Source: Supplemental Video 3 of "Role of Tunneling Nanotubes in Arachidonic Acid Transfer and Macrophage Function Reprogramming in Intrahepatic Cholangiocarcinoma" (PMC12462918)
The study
The authors co-culture human bile duct cancer cells with macrophages and ask whether tunneling nanotubes (TNTs), thin actin-based bridges between cells, play a part in communication between the two cell types, and what this does to the macrophages.

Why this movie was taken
It belongs to the experiments on fatty acids in the co-culture. HuCC-T1 tumour cells were stained with BODIPY 493/503 (green, a dye for neutral lipids, used here to follow fatty acids) for 30 min before co-culture. The macrophages were derived from THP-1 monocytes with PMA and express mCherry (red). Hoechst 33342 marks nuclei of cells (blue). No inhibitor is mentioned for this movie. Single merged-colour view, live confocal time-lapse at 37 °C and 5% CO2. No clock or scale bar is visible in the frames supplied; frame interval, total duration and scale are not stated.

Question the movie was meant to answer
Where is the green lipid label in and between the tumour cells and macrophages, and does its distribution change over time?

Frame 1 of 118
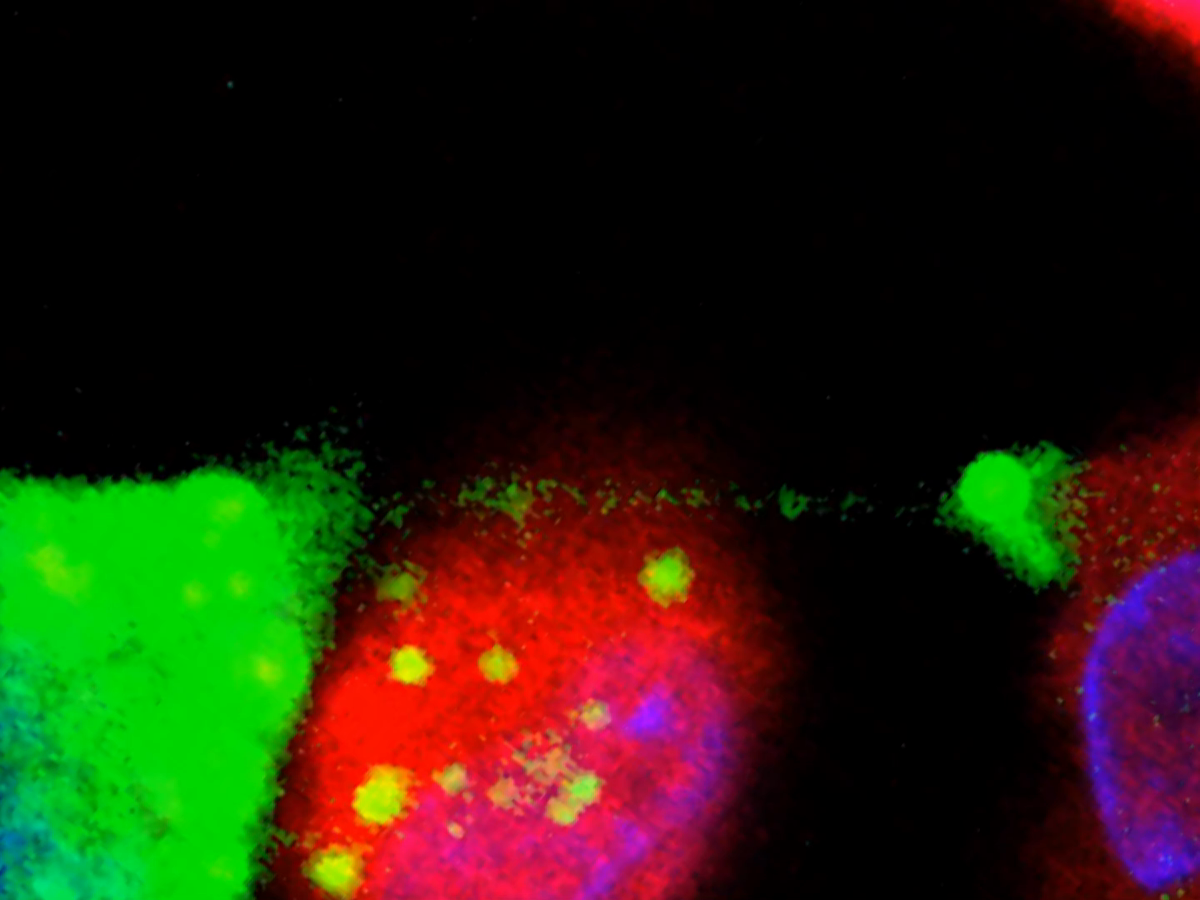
This co-culture pairs a HuCC-T1 bile duct cancer cell, loaded with BODIPY 493/503, with mCherry-expressing THP-1 macrophages. Cells store fatty acids as triglycerides and sterol esters in lipid droplets, where this dye concentrates. Macrophages can take up lipid by scavenging free lipid, engulfing vesicles or debris, or, as tested here, possibly through TNTs, actin-cored bridges; in endothelial cells, BODIPY-stained droplets do travel inside TNTs, in both directions (PMC4476149).

The macrophage beside the tumour cell already holds several discrete BODIPY-positive bodies, some near the cell edge and others over or beside its nucleus, so labelled lipid was present before filming began. They are probably droplets or lipid-filled endosomes; whether the lipid came from the tumour cell is unproven, since BODIPY can leave a stained cell and label the macrophage's own droplets. The tumour cell is BODIPY-filled almost throughout, so bright that its own droplets are masked, and its corner facing the macrophage frays into a dimmer, probably thin, protrusion. From there a faint, broken BODIPY trail, denser over the near macrophage and at one site in the gap, runs to a bright, rounded body at the edge of a second macrophage, whose interior has little label. The trail could be a TNT with cargo at its far end, but a retraction fibre or a tumour-cell fragment would look similar, and actin is unlabelled.

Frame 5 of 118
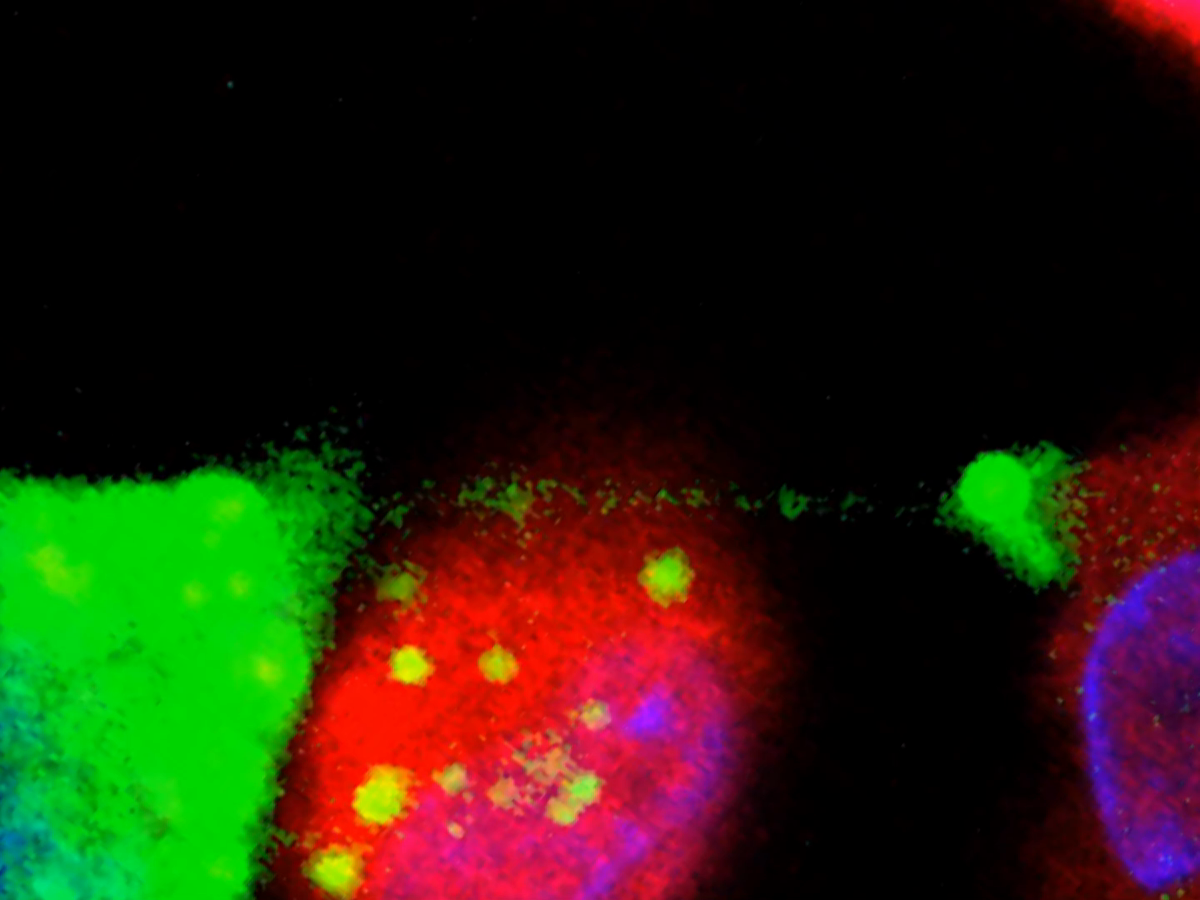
Neither the tumour cell nor the macrophages changed visibly over this interval: the BODIPY-positive bodies in the near macrophage, the broken trail and the rounded body at the second macrophage all keep their places and brightness. Even the fine speckle along the trail repeats, which live cells imaged anew would not give, so these frames are probably one time point held on screen. The stillness therefore cannot be read as anchored droplets, a stable bridge or stalled cargo. In other living cells, droplets and endosomes usually jostle or run along microtubules within seconds to minutes, so transfer can be judged only once a new time point appears.

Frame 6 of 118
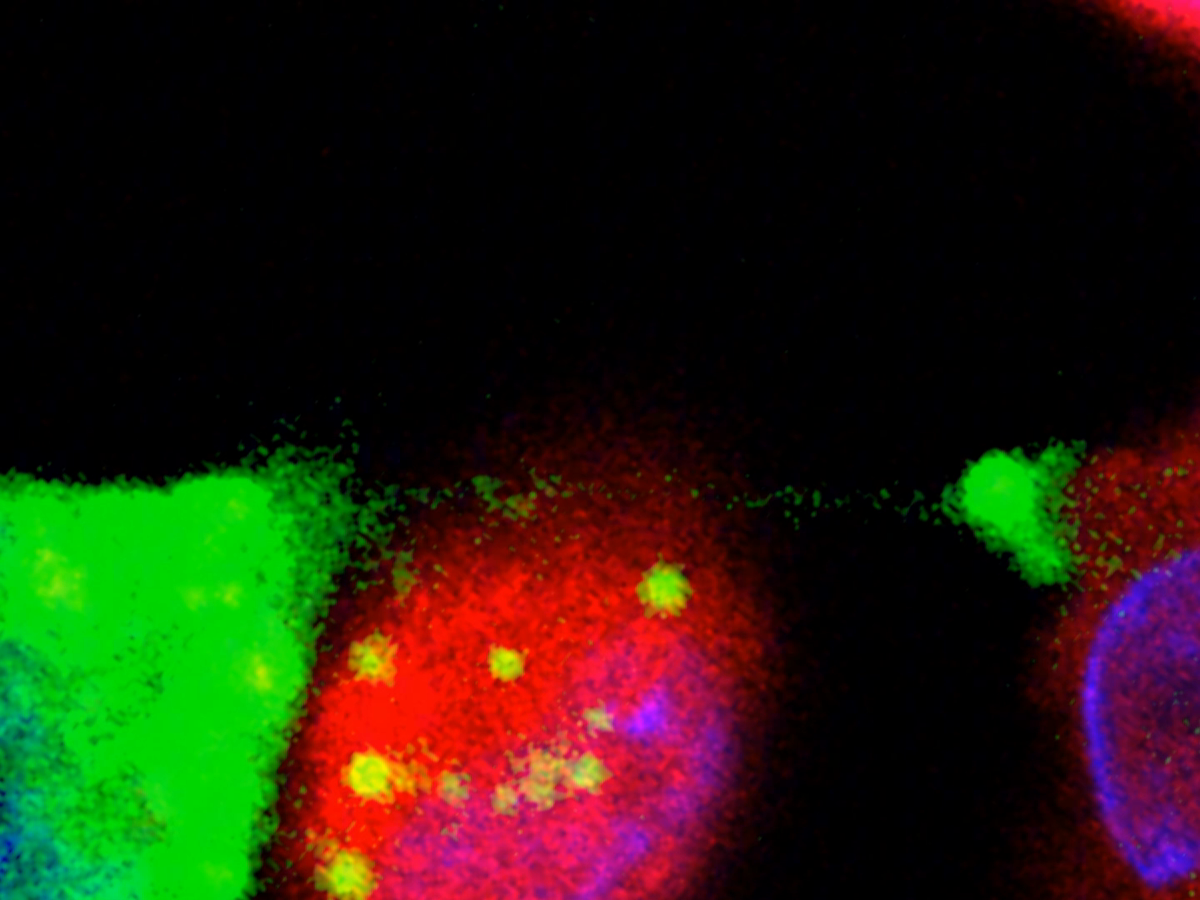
The near macrophage is shuffling its BODIPY-positive bodies, and this is the first new time point, which supports reading the earlier stillness as a held image. The bodies move separately: one shifts by about its own width toward the tumour-facing edge, its neighbour edges slightly the other way, and those by the nucleus regroup. The nucleus barely moves, so this is traffic inside the cell rather than drift. Short, uncoordinated steps fit droplets or endosomes jostled by cytoplasm and pulled by microtubule motors, though one interval cannot separate these. A dim body near the tumour cell fades and faint label appears beside a large one, probably as bodies change focal plane.

The trail keeps its course but dims: its patch over the near macrophage weakens and the one in the gap almost disappears. A weakly labelled structure therefore persists there, while its label has dispersed, shifted or left the focal plane. No packet can be followed along it, and the rounded body stays at the second macrophage, so transfer is still not shown.

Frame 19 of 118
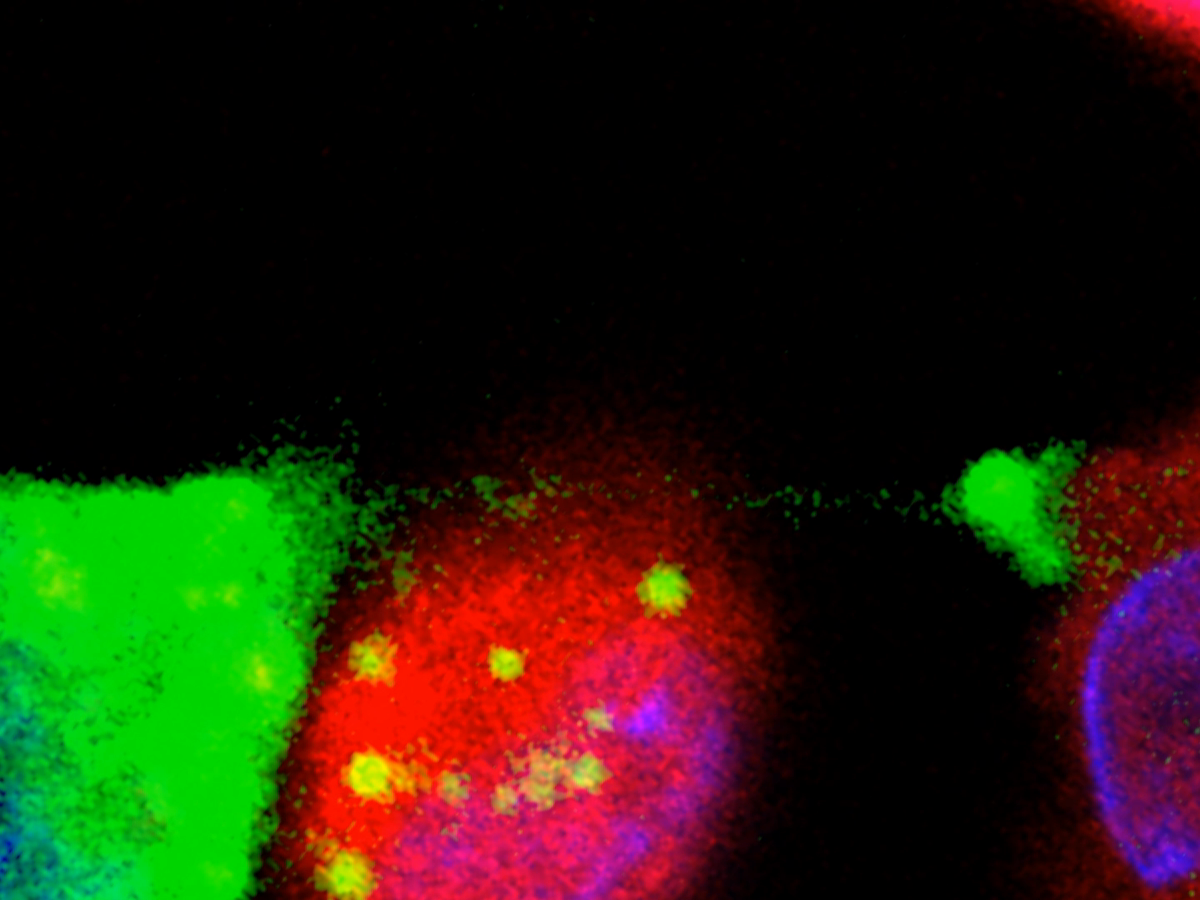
The cells show no new activity in this interval: the near macrophage's BODIPY-positive bodies, the tumour cell's frayed corner, the trail and the rounded body at the second macrophage all stay put, and even the fine speckle repeats. This is again one time point held on screen, so the 19 frames so far contain only two distinct moments. The stillness says nothing about whether the macrophage's droplets or endosomes have stopped moving, and it adds no evidence that the trail is a lasting bridge.

The held image does show that the tumour cell contains a few bodies where signal in the mCherry channel overlaps BODIPY. These are probably dense lipid droplets whose intense dye emission spills into that channel, or autofluorescent lysosomes. Material received from a macrophage would look similar, so they cannot be taken as evidence of exchange in the reverse direction.

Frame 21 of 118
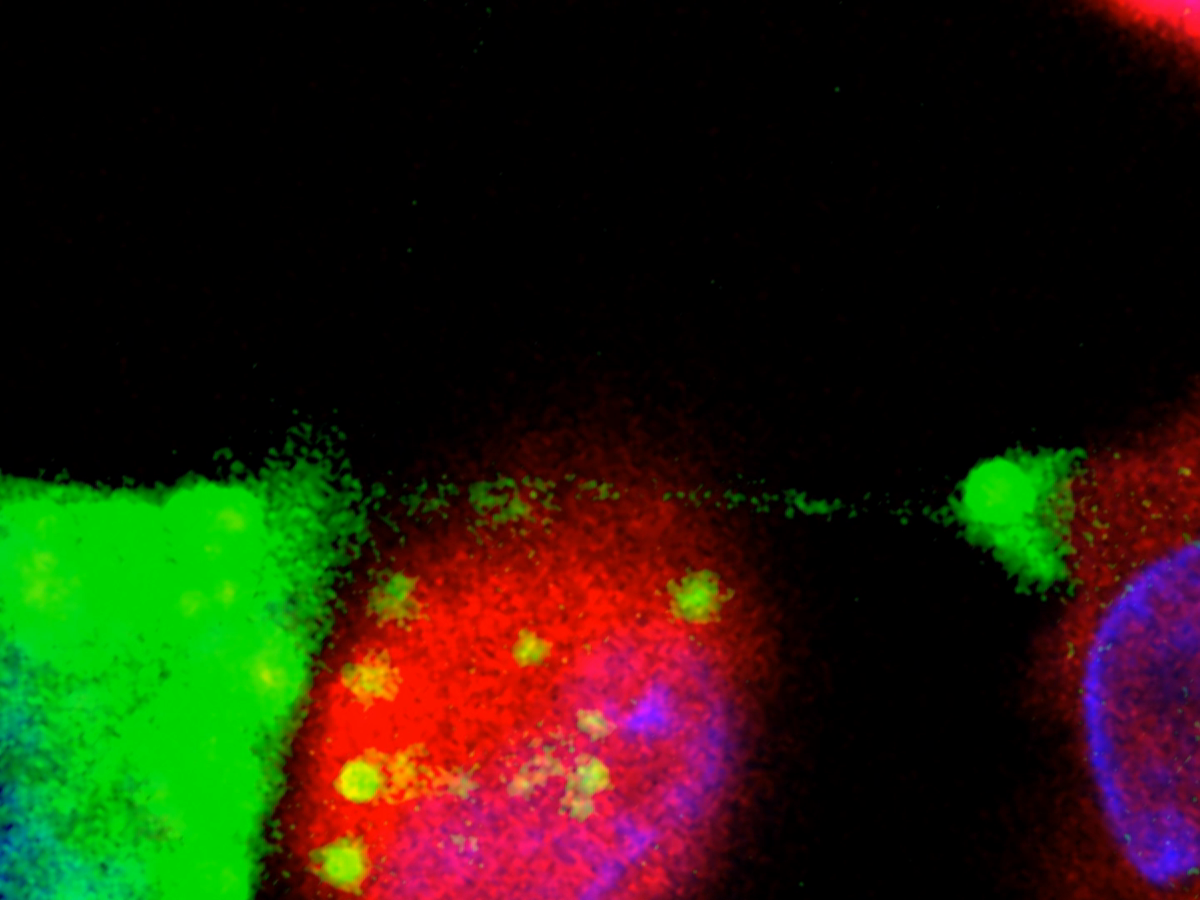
The near macrophage is again rearranging its BODIPY-positive bodies in this third distinct time point. The body at its far edge and the mid-cytoplasmic one each move about half to one body width away from the tumour cell, while the two along the tumour-facing side barely shift and the cluster over the nucleus loosens. The nucleus holds still, so this is organelle traffic, still with no shared course from the tumour side inward.

A body becomes distinct at the macrophage's tumour-facing edge, where only faint label lay before. Because a dim body had faded near there earlier, a return into focus is more likely than fresh uptake, though arrival from the tumour cell is not excluded.

The trail keeps its course and regains two denser patches close to where they lay at frame 1, one over the macrophage and one in the gap. Their weakening and return could be swellings of a thin tube moving out of and back into focus, or lipid cargo dispersing and regathering; neither has been followed in one direction. The rounded body stays at the second macrophage, whose interior gains no clear label.

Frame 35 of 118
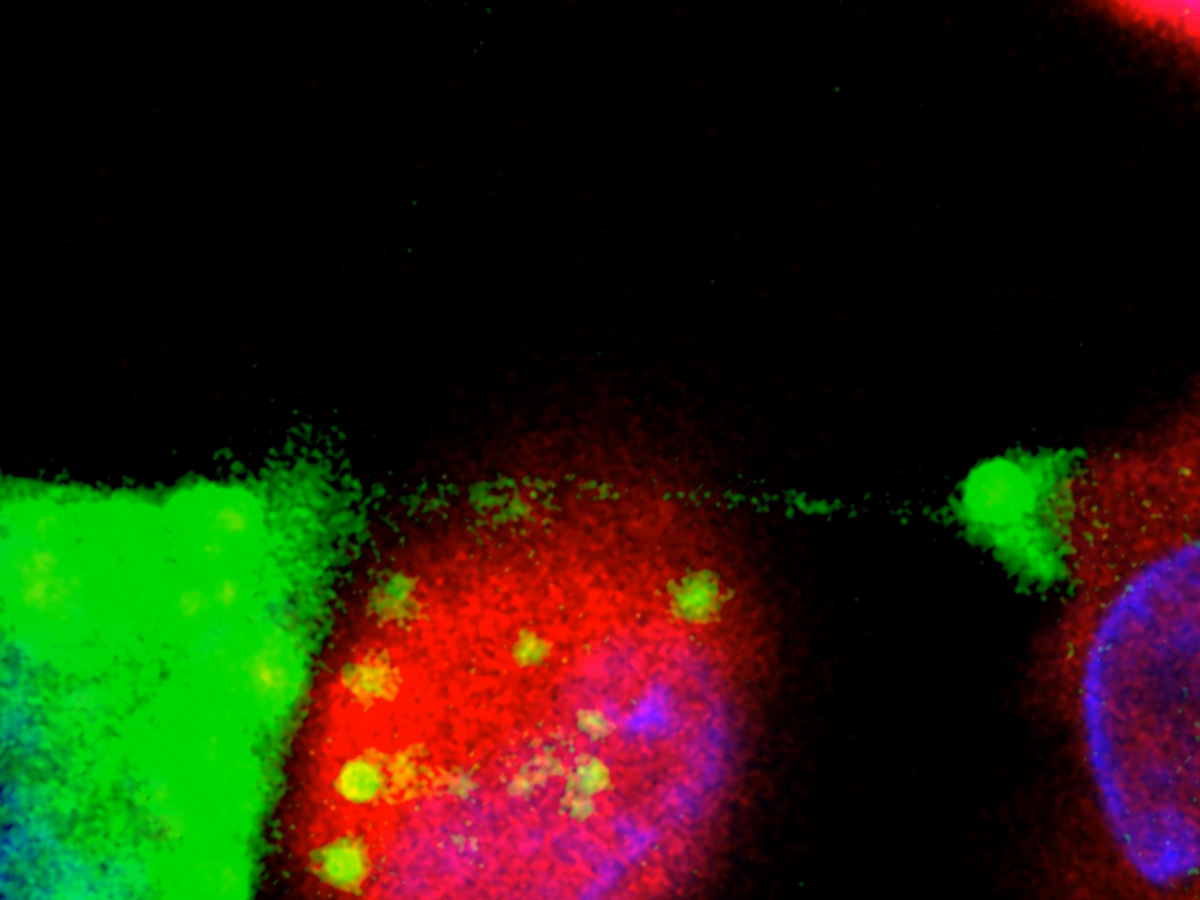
The cells show no new activity here: the near macrophage's BODIPY-positive bodies, the trail's denser patches and the rounded body at the second macrophage keep their places, and the fine speckle repeats. This is the third time point held on screen, so 35 frames still sample only three moments. The patches' stillness therefore does not show that cargo is stalled in a bridge, and transfer remains unproven.

The held image does show that the macrophage's lipid bodies differ in form. One near the tumour-facing side is compact and round, with a ragged, dimmer streak reaching toward the nucleus, while those over or beside the nucleus form a loose cluster. The round one is probably a larger droplet or lipid-filled endosome, and the streak and cluster may be smaller bodies that are crowded, out of focus or moving during the scan. The streak cannot be read as a track of inward transport.

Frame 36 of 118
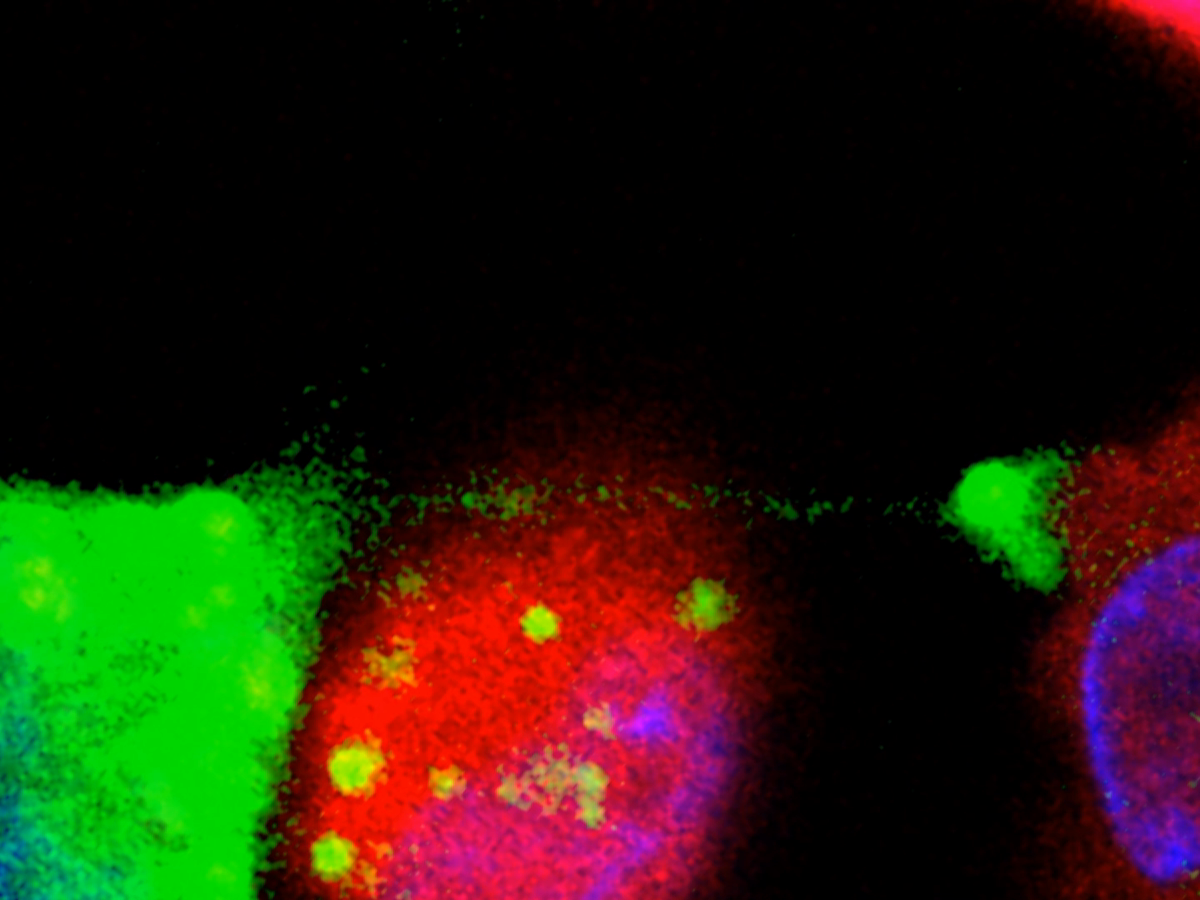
The tumour cell is remodelling its frayed corner in this fourth distinct time point: the blunt fringe becomes a slanted wedge, with a sparse line of label angling outward, away from both macrophages. This fits a thin ruffle or filopodium-like extension, probably actin-driven, although a changed focal plane could contribute. Its main margin moves the other way, drawing slightly back from the cell-free space together with bodies inside it, so the cell body is probably retreating while the corner reaches out.

The near macrophage keeps rearranging its lipid bodies without a common direction. The mid-cytoplasmic body moves about two thirds of its width away from the nucleus and sharpens, while one along the tumour-facing side shifts slightly inward and dims. The streak beside the large round body is gone; that body looks wider, so the streak may be lying over it, and the small body by the nucleus, seen at frame 1, is distinct again. The body nearest the frayed corner nearly fades out, so its brightness probably depends on focus, which weakens fresh uptake as an explanation.

The trail persists, but its patches become thinner and less distinct, with no packet traceable along it. The rounded body stays at the second macrophage, so transfer remains unproven.

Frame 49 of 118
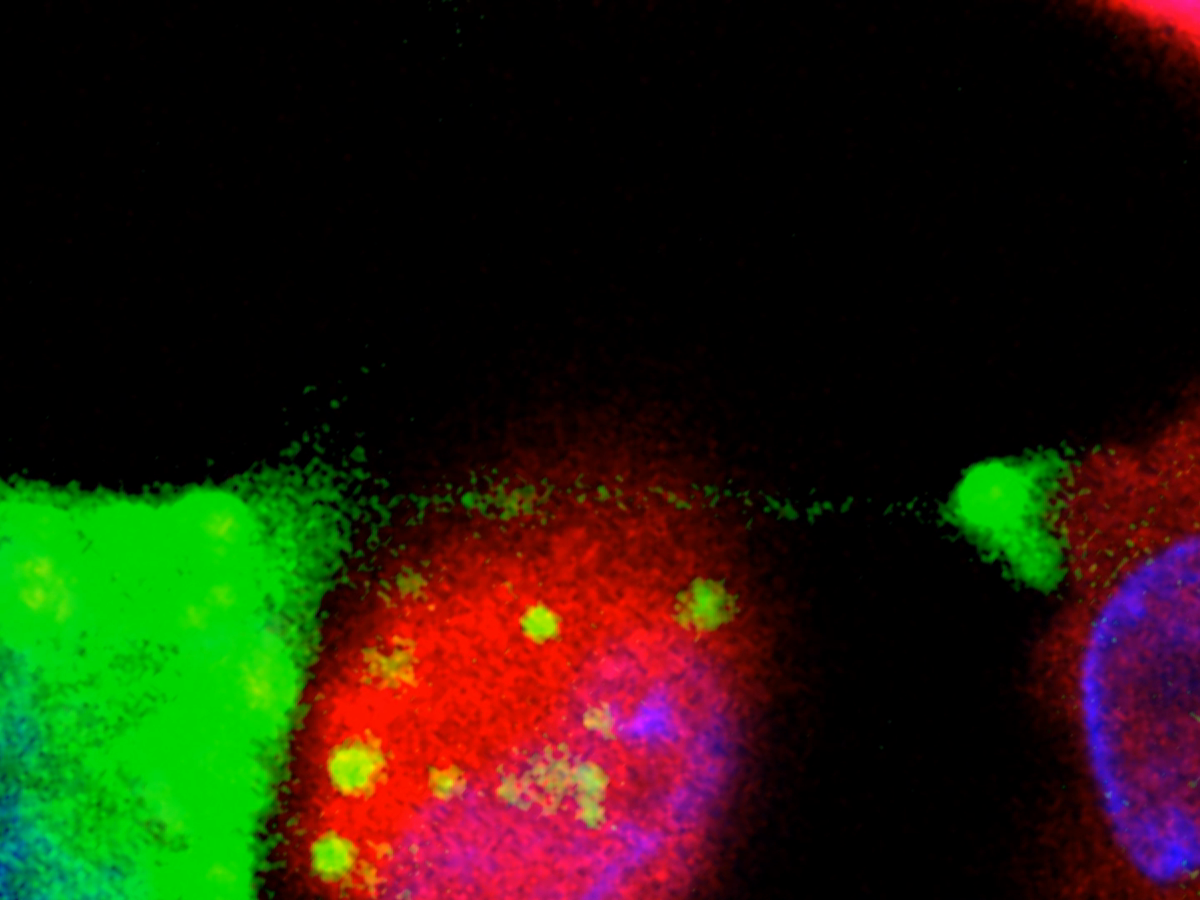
The cells show no new activity in this interval: the tumour cell's slanted wedge and outward line, the near macrophage's lipid bodies, the trail and the rounded body all repeat down to the fine speckle. This is the fourth time point held on screen, so the stillness does not show that the wedge has stabilised or that cargo has stalled.

The held image does suggest that the two macrophages relate to labelled lipid differently. In the near macrophage, most BODIPY-positive bodies lie within the mCherry-labelled cytoplasm, and mCherry is about a quarter weaker at the large round one than around it, as expected if a lipid body displaces cytoplasm. The rounded body at the second macrophage shows almost no mCherry, and its dimmer limb lies along that cell's edge, so it is probably tumour-derived material attached outside, or the swollen end of a tumour-cell process, rather than lipid already taken in. The macrophage's thin, dim edge could hide some overlap, so uptake there is neither shown nor excluded.

